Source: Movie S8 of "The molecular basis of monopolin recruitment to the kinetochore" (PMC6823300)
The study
The authors ask how the monopolin complex is recruited to the kinetochore protein Dsn1 in budding yeast (Saccharomyces cerevisiae), and test what parts of the Dsn1 N-terminus do in meiosis.

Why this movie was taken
It is the live example for the mutant DSN1-L72A F74A, with two residues of the Box 1 motif changed to alanine. Diploid cells were put in sporulation medium for about 2 h, then imaged. Cyan is CEN5-GFP, marking the centromere of one copy of chromosome V (heterozygous), so one sister chromatid pair per cell. Red is Mtw1-tdTomato, marking kinetochores and used to follow meiotic progress; the methods for this assay also describe Pds1-tdTomato, whose loss marks anaphase I onset. Single field, maximum projection, contrast adjusted; letters A to D mark individual cells. Frames are probably 15 min apart; the printed clock runs from 0 to 4 h 45 min. The scale bar label is hard to read (possibly 3 µm).

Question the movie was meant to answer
In this mutant, where do the CEN5-GFP-marked sister centromeres go relative to the kinetochores when the cells divide in meiosis?

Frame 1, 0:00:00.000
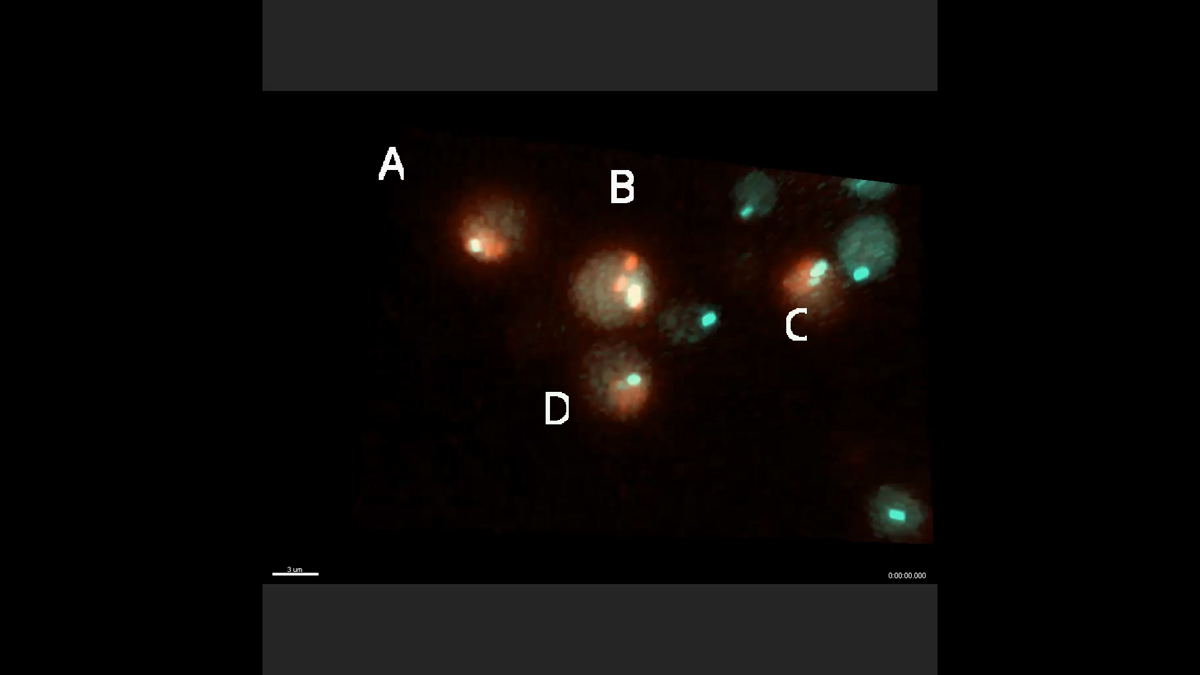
These are budding yeast cells early in meiosis, when each chromosome has been copied into two sister chromatids. Dsn1 and Mtw1 belong to the MIND (Mis12) complex, which links centromeric chromatin to the microtubule-binding parts of the kinetochore. In normal meiosis I, monopolin docks on the Dsn1 N-terminus and clamps the two sister kinetochores together, so they attach to the same pole and travel together while homologs part; sisters separate only in meiosis II. The L72A F74A change alters Box 1, which may weaken that docking. Because only one chromosome V homolog carries CEN5-GFP, its signal going to a single pole at anaphase I means sisters co-segregated, whereas signals at both poles mean they split.

A and D each show one main CEN5 focus beside a diffuse tdTomato patch. The caption names only Mtw1 as the tdTomato marker, so the patch may be kinetochores not yet gathered by a spindle, or nuclear Pds1 if this strain also carries it; either places the cells before anaphase I. C has a similar patch, with CEN5 elongated or in two close spots, perhaps sisters already under tension. In B, Mtw1 already forms three discrete clusters, one coinciding with CEN5. That is more than one division makes, so B has probably passed meiosis I; the authors left it unscored as too advanced. The unlabelled cells show CEN5-GFP but little tdTomato, so their stage cannot be read.

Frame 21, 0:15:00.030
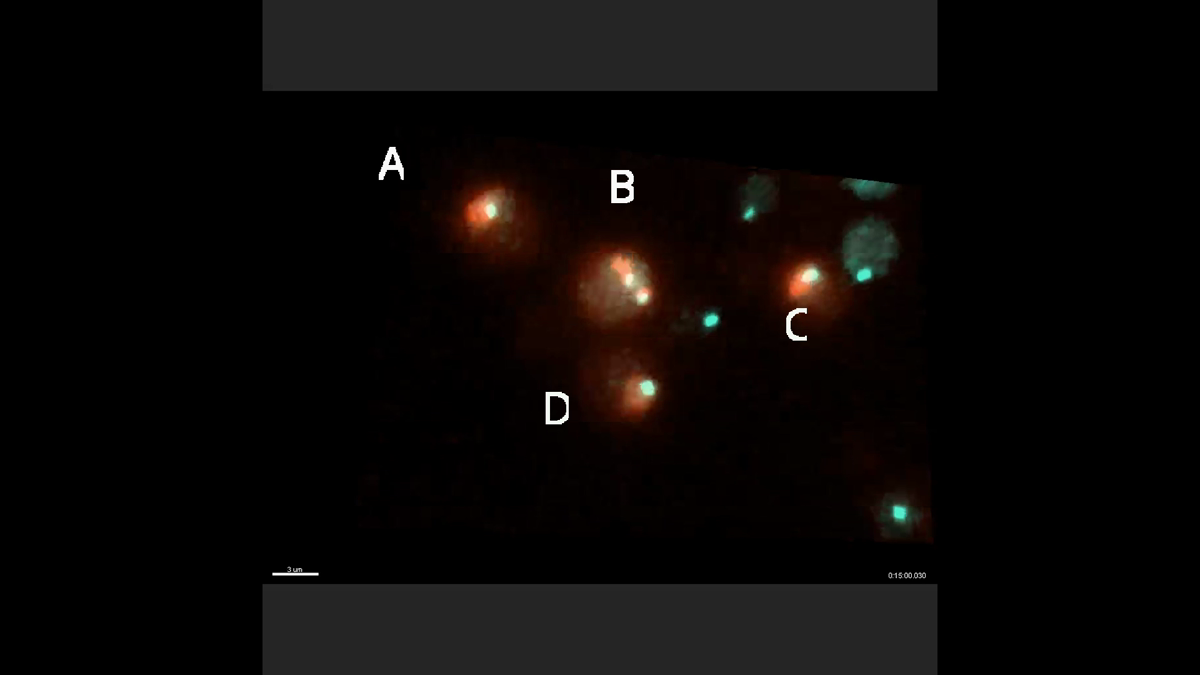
Cell B is separating its two CEN5-marked sister centromeres, most likely on meiosis II spindles. The single elongated focus has become two, about 1.6 µm apart. One sits at the inner edge of the larger Mtw1 group and the other with a smaller Mtw1 spot, so each sister is probably attached toward a different pole. Since B already had three Mtw1 clusters in the first frame, a normal second division would produce the same split, and it says little about monopolin. The gap is also short, so this could be stretching rather than completed segregation.

A, C and D keep a diffuse tdTomato patch, consistent with anaphase I not yet begun. CEN5 in C is now one compact focus, as is D's, so any earlier split in C was reversible, or the two spots now overlap in projection.

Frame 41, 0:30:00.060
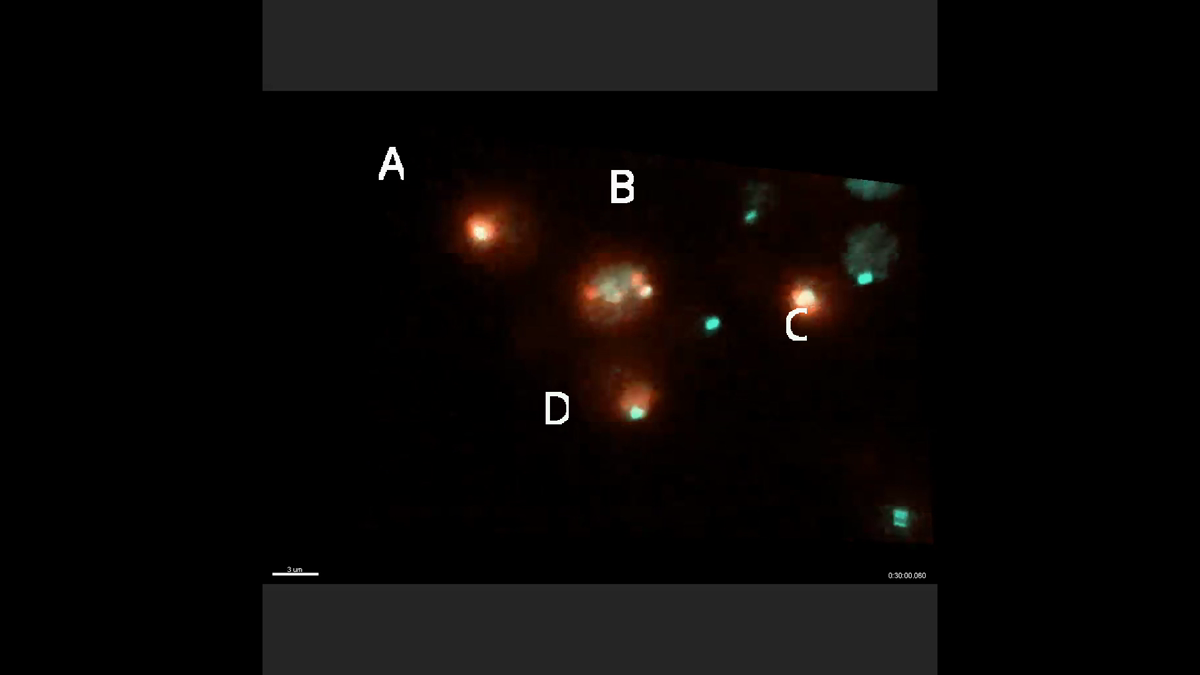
Cell B has moved its kinetochores further apart, as in anaphase II. Mtw1 forms three sharp clusters, the outermost about 3.6 µm apart, plus a fainter central signal. Four kinetochore groups fit meiosis II rather than a two-pole anaphase I, so B's CEN5 split is no evidence for a meiosis I defect. One CEN5 focus lies at an outer Mtw1 cluster, and a weaker, blurred CEN5 signal coincides with the central Mtw1 signal about 2.1 µm away, probably its sister.

In A and C, CEN5 now coincides with a compact, bright tdTomato signal instead of sitting beside it. The kinetochores have probably gathered onto a short spindle, though overlap in projection could look the same. Neither cell shows two poles, so anaphase I has not visibly started. In D, CEN5 has crossed to the other side of a persisting tdTomato patch as one focus, so the centromere is mobile, or the nucleus has turned, without resolved sister separation.

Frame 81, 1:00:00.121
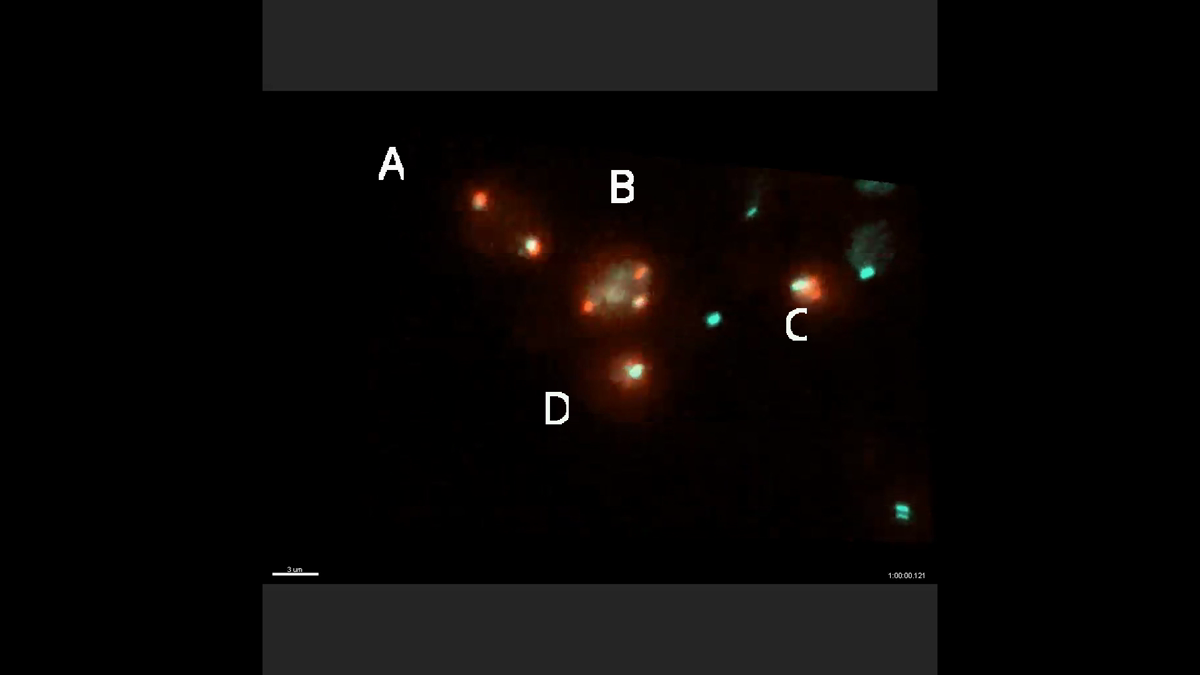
Cell A has carried out a first division, apparently sending sister centromeres to opposite poles. Its compact kinetochore mass resolved by 0:45 into two Mtw1 clusters about 2 µm apart, with CEN5 stretched along the axis between them, as expected if the sisters are pulled both ways. By 1:00 the clusters are about 4.7 µm apart and the haze around them has dropped, consistent with anaphase I. The stronger CEN5 signal sits at one pole, but a second one, about half as bright, sits with the other Mtw1 mass. The authors also scored A as opposite-pole segregation; the uneven brightness leaves some doubt from these frames alone.

C also formed two Mtw1 clusters by 0:45, about 2.5 µm apart, as its tdTomato haze fell. Its main CEN5 signal was at only one, which favours sisters travelling together, although the spindle was short enough that this could still be metaphase I. The clusters now look closer, probably because the spindle tilted or shortened.

D's CEN5 has joined its tdTomato signal, but no two poles are resolved. B keeps three sharp Mtw1 clusters and a fainter central one, which still fits meiosis II.

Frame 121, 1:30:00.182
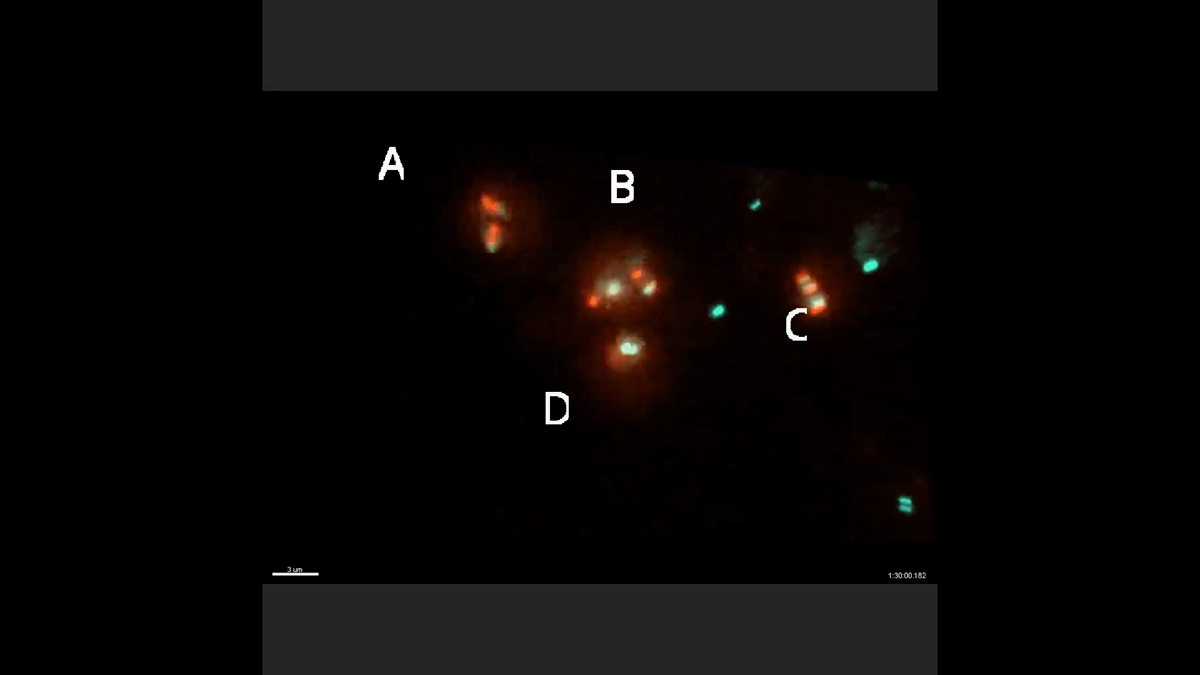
Cell A has probably left anaphase I and is entering meiosis II with one CEN5 sister in each half. Its two Mtw1 masses have drawn back from about 4.7 µm through 2.7 µm at 1:15 to 2 µm, as expected if the first spindle has disassembled, though tilt could contribute. At 1:15 a CEN5 signal lay at the edge of each mass, and both masses still carry one as they lengthen, perhaps while kinetochores spread along new spindles. This supports a sister split at meiosis I.

C has drawn its kinetochores into a row of about three Mtw1 spots spanning 2.1 µm, with the main CEN5 focus toward one end and weaker signal on the middle spot. Having already shown two clusters at 0:45, it is probably arranging kinetochores on meiosis II spindles.

D's CEN5 left the tdTomato patch and returned, so their earlier overlap was probably projection. It is now two-lobed while the patch persists, perhaps sisters separating slightly before anaphase.

B now shows a sharp central CEN5 focus on its fourth Mtw1 cluster, about 2.3 µm from the one at an outer cluster. Its sisters are separated, as meiosis II would leave them.

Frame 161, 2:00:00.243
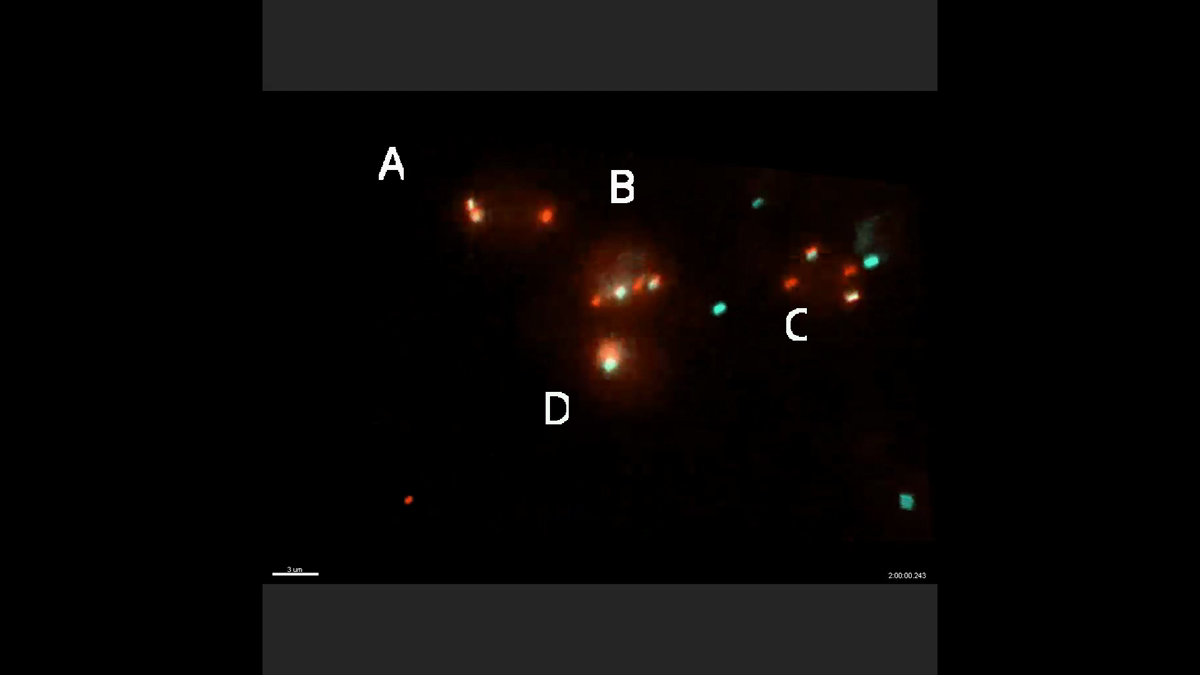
Cells A and C have probably entered anaphase II. By 1:45 A's kinetochores had resolved into four close Mtw1 clusters, apparently the ends of two short spindles lying side by side, with one CEN5 sister on each spindle, about 2.3 µm apart. By 2:00 the two sets of poles were about 4.7 µm apart, with both CEN5 foci on adjacent Mtw1 spots at one end and none at the other. Sisters already on separate spindles before anaphase II must have parted earlier, so this supports a split at meiosis I.

In C, the row of kinetochores resolved by 1:45 into four Mtw1 clusters, two on each side about 4 µm apart. One cluster on each side carries CEN5, diagonally placed, so the sisters are fully separated. Which clusters share a spindle is unclear: crossed spindles would mean the sisters parted now, whereas other pairings would mean they split at meiosis I. CEN5's earlier single-pole position favours the first.

B's CEN5 foci remain about 2.2 µm apart. D's CEN5 is one focus again, so its two-lobed state was transient. D's diffuse tdTomato has condensed into a compact bright mass, as A's and C's did at 0:30, so its kinetochores have probably gathered onto a short spindle before anaphase I.

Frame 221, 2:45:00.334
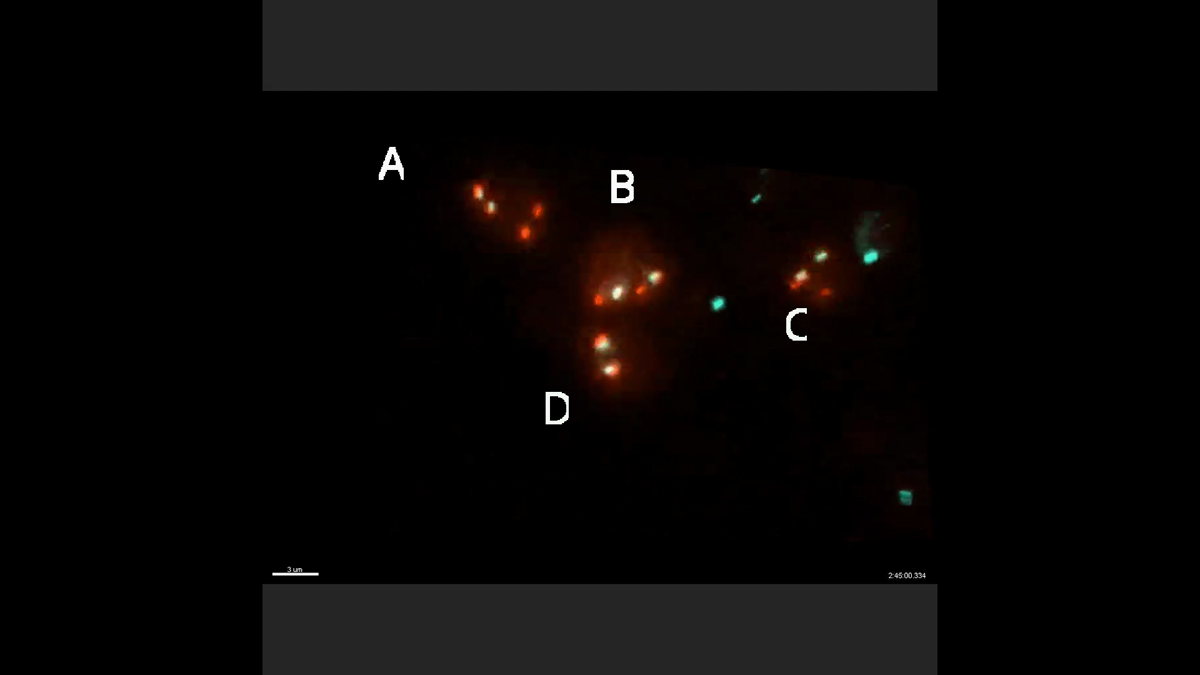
Cell D has probably just entered anaphase I and is sending sister centromeres toward opposite poles. Until 2:30 it kept one tdTomato mass with a two-lobed CEN5 signal. By 2:45 the haze around it has dropped, consistent with anaphase onset and with Pds1 destruction if that marker is present, and two Mtw1 clusters lie about 1.7 µm apart, each carrying CEN5. Because D was followed from before division, it joins A as a case of failed sister co-orientation, as weakened monopolin docking would predict. The spindle is still short, so remaining centromeric cohesin could yet pull the sisters back.

A resolved into four Mtw1 clusters by 2:15, its two CEN5 sisters on the neighbouring pair at one end. This completes the outcome expected of two parallel meiosis II spindles that each carried one sister. C's four clusters have drawn closer and rearranged, probably as anaphase II spindles disassembled, so their positions no longer reveal ancestry. B, nearly static, keeps four clusters in a row, two of them CEN5-marked, and probably holds finished meiotic products.

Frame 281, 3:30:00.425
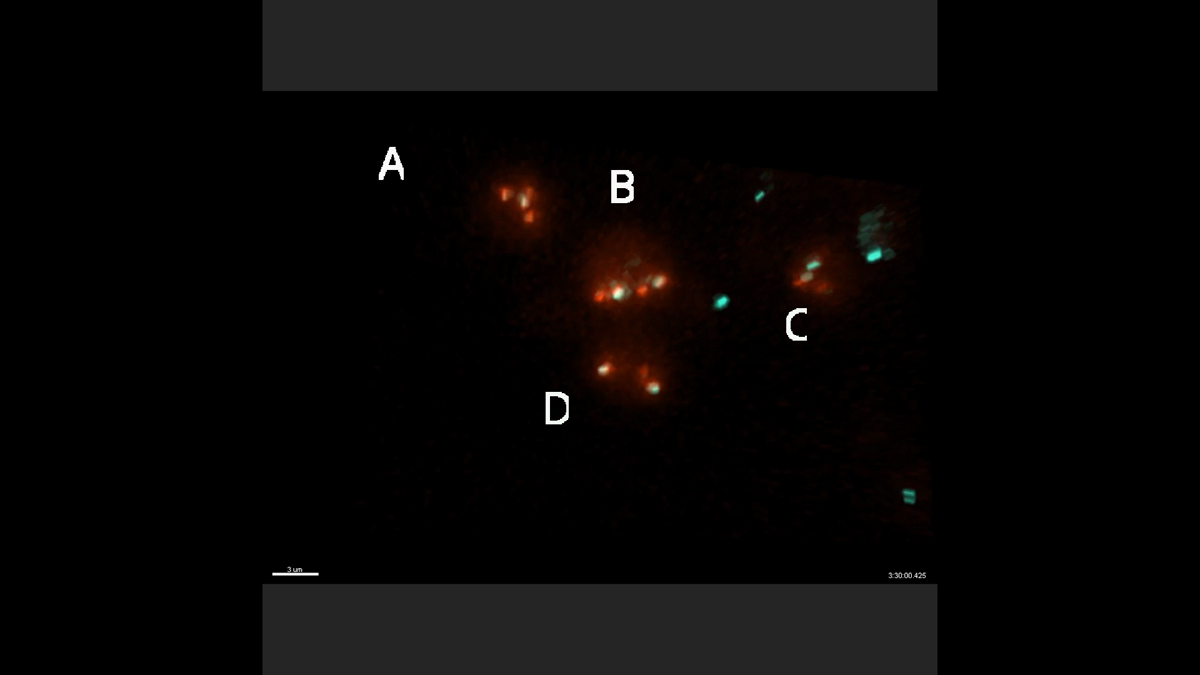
Cell D has carried its two CEN5-marked sisters through what is probably anaphase I to opposite poles, and has likely started meiosis II. By 3:00 its two Mtw1 masses were about 2.9 µm apart, each with CEN5. By 3:15 both had drawn back to under 1 µm, and by 3:30 CEN5 lies at two sites about 3.7 µm apart, with a third Mtw1 cluster now resolved beside one of them. Whole kinetochore masses moved together, so spindle I disassembly and re-separation on meiosis II spindles, as in A, explains this better than cohesin recoiling; tilt could exaggerate the dip. The 3:00 arrangement strengthens the case for failed sister co-orientation in D, although the present positions alone cannot show which division parted the sisters.

A's four Mtw1 clusters have gathered from roughly 4 µm to within about 2.3 µm, probably after anaphase II spindle disassembly. C's Mtw1 has dimmed and its two CEN5 foci have moved closer. B is essentially unchanged, supporting completed meiosis.

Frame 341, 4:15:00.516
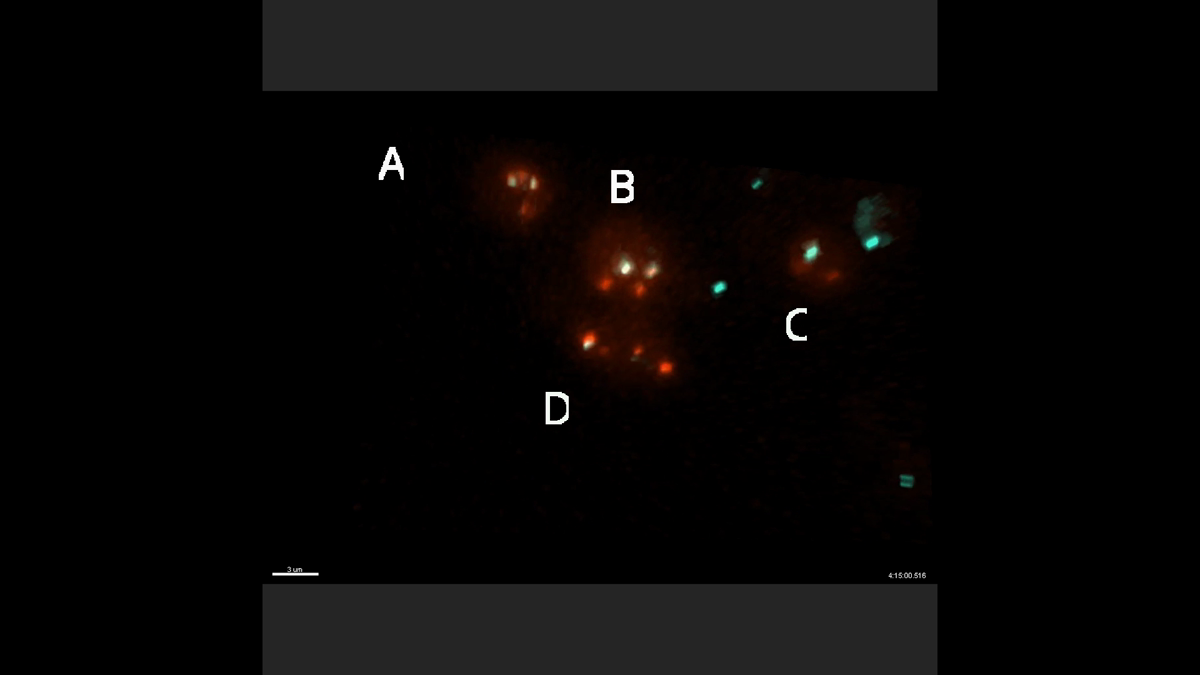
Cell D is making its second division, drawing its kinetochores into a row of four unequal Mtw1 clusters spanning about 5.4 µm: two bright at the ends and two faint inside. One CEN5 focus rides on an outer cluster; a much fainter one lies beside an inner cluster nearer the other end. After a sister split at meiosis I, one sister would probably be lagging as it reattaches to a meiosis II spindle.

Before that, D's kinetochore masses stayed apart, about 3.5 µm at 3:45 and slightly less at 4:00, so the re-separation at 3:30 held. One CEN5 sister stayed with its mass while the other left its pole, spread into a faint smear between the masses at 3:45, and lay near its sister's mass at 4:00. The smear suggests stretched centromeric chromatin. It could reflect cohesin still tethering the sisters, as protected cohesin resists bipolar pulling in Dsn1 mutants that cannot bind monopolin (PMC3701701), or a single sister changing its attachment; rotation or overlap in projection is possible.

In B, the four clusters have regrouped into a compact array, with the CEN5 pair about 1.8 µm apart. A keeps its two CEN5 foci on neighbouring clusters, while C's have merged in projection. These look like settled meiotic products.

